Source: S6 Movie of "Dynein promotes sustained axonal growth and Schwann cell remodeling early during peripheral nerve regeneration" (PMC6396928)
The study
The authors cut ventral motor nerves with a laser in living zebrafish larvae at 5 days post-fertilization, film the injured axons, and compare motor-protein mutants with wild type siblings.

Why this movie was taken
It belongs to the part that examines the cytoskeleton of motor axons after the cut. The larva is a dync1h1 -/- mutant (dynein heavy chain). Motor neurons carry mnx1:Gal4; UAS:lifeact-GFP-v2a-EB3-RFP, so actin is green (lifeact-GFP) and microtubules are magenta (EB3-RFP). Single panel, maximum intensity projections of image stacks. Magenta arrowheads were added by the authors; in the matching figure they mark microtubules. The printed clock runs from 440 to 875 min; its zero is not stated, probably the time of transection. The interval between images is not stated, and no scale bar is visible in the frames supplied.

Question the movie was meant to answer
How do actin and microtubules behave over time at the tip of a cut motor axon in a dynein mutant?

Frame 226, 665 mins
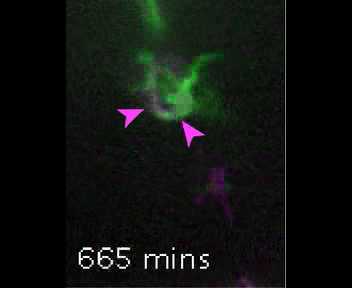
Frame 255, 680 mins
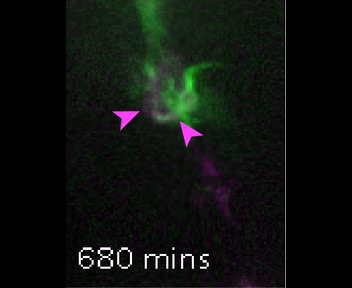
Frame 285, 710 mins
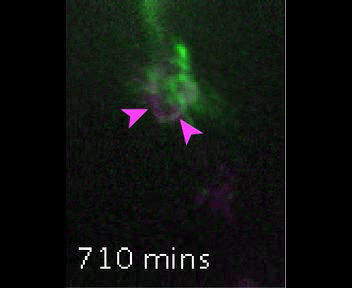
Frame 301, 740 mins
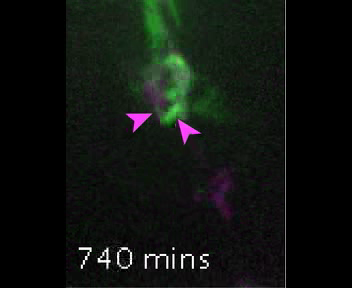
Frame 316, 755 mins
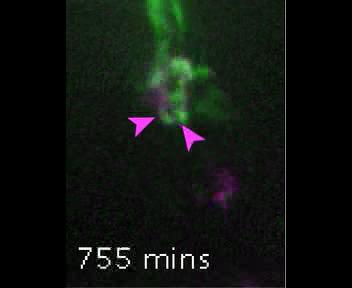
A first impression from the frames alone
A secondary coil forms on the far limb and shifts toward the cell body, perhaps how the U becomes a nearly closed loop. Seen: at 665 min the far distal corner, where lifeact and EB3-RFP overlap, becomes a compact rounded body. It resolves into a small ring with a dimmer core at 680-695 min and is larger and more proximal at 710 min. By 725-755 min the overlap forms a rounded arch on the far side, reaching the proximal corner. Inference: the free ends of the turned microtubules may keep growing or sliding and curl into a second loop that is pushed back toward the cell body, so the hairpin lengthens from its far end. The notes mention the small loop but not its progression. Alternatives are unrelated rings at successive time points, actin compaction with spill-over into the RFP channel, or a tilted loop seen in projection.

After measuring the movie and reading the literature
Bright microtubule-marker patch climbs as loop closes
In one cut motor axon lacking dynein, a bright patch of microtubule marker on the outer side of the looped tip moves toward the cell body while the open side of the loop fills in, but the biggest move happens in a single gap between images when the whole tip changes appearance, and the claimed second coil is not seen in the microtubule channel.

Two things must be said first. The claimed second coil fails its own test: no small ring is seen in the microtubule channel at 680-695 min. And the largest move falls in a single gap between images, 710 to 725 min, where the whole tip changes; whether one structure persists needs unprojected stacks, which are not available. All of this is one axon in one movie.

When a motor axon lacking dynein is cut, its microtubules can fold into a loop at the stalled tip. The question was whether a second coil forms on the outer limb and moves toward the cell body, closing the loop.

Part is in the pixels. In RFP a compact body sits at the far distal corner and survives subtraction of estimated GFP spill-over. It is visible from 620-650, earlier than stated. Its peak moves proximally from y 109 at 650 to 96 at 710, then 76 at 725-740 and 65 at 755-770, while the distal margin and a fixed haze stay in place. The proximal-far side fills: RFP relative to the ring median is 0.59-0.78 at 560-680, 0.82-0.85 at 695-710 and 1.08-1.40 from 725.

Several measurements speak against a simple progression. At 710-725 RFP similarity drops to 0.60, the lowest of 11 pairs, and the best match shifts the whole bulb pattern 12 px, in GFP 14 px. The path is smoother than chance, but so is that of actin. After 770 the arc drifts back. Spill-over-corrected closure overlaps early values at 800 and 860, and raw RFP was also high in that sector at 440-500. The 'dim core' is in GFP only, no deeper than background pits.

I put remodelling of one loop at about 45% and whole-bulb movement, tilt or changed focal range at 40%. Growth of free ends is untested: no comets can be followed at 15 min.

The source paper prints the endpoints from this same axon: open proximally at 680 (Fig 5J'), closed at 785 (Fig 5K'). It counts loops in 8 of 37 mutant axons but, in the passages read, does not describe their course. S4 and S5 show no comparable loop.

The nearest known work, dynein-mutant worm dendrites, already shows tip loops that form, enlarge and collapse, with occasional secondary loops. What remains is a modest lead: the course of loop closure in a regenerating axon. Unprojected stacks at 695-740 min would decide whether it is one structure.

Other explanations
1. Whole-bulb movement, tilting in projection or changed z-range (about 40%). For: at 710-725 the best match moves the whole bulb pattern 12-14 px in both channels and similarity is lowest; a second strand becomes visible beside the shaft and the bulb outline changes. Against: distal margin and haze stay put, shaft centroid moves only 1.6 px at that step, and a slow RFP shift precedes it.
2. Independent successive structures, for example a neighbouring axon (about 10%). For: 20 px jump, two strands. Against: signal at the old position drops as the new one rises. Needs 3D.
3. Actin compaction with spill-over into RFP, for the body (about 3%): it survives subtraction. For the 'dim core' this actin-side reading is favoured, since the core is in GFP only.
4. A second coil from free ends growing round the far limb, as the first reader proposed (about 2% as sole account): no RFP ring at 680-695, and end growth cannot be tested.

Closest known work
Nearest: PMC5399302 (opened by passages). C. elegans dhc-1 mutants form dendrite-tip microtubule loops that repeatedly form and collapse by buckling and twisting, enlarge, and occasionally have smaller secondary loops along the dendrite. Same: dynein heavy chain loss, tip loops, remodelling. Different: dendrite, not regenerating axon (axonal microtubules looked normal there); seen at sub-second intervals; no patch moving along one limb in the passages read. What is left as new: the time course of one loop in one regenerating vertebrate axon.
PMC6396928 (source, opened by passages): same axon, loop reported, course not.
PMC4739764 (opened by passages): dynein loss leaves minus-end-out microtubules at fly axon tips; no loops in the passages returned.
PMC3846809 (opened by passages): review mentioning looped microtubules in axon swellings.
PMC12933142 (not opened; abstract opening only): curled microtubules in axonal swellings after GSK-3beta changes.

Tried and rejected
Small-ring radial template locked onto dark background and was discarded; replaced by a hole-depth test that finds the main loop. Ring coverage by threshold saturated near 1.0. Angular peak tracking was noisy (RFP rho 0.68, p 0.04 in a chosen window; GFP none). Smoothness against shuffled time was passed by GFP too, so is not specific. Rigid matching did not recover continuity at 710-725. Speed not reported: the scale bar is on another panel. Nine literature searches gave no report of hairpin closure in a regenerating axon; absence in this index is weak evidence.

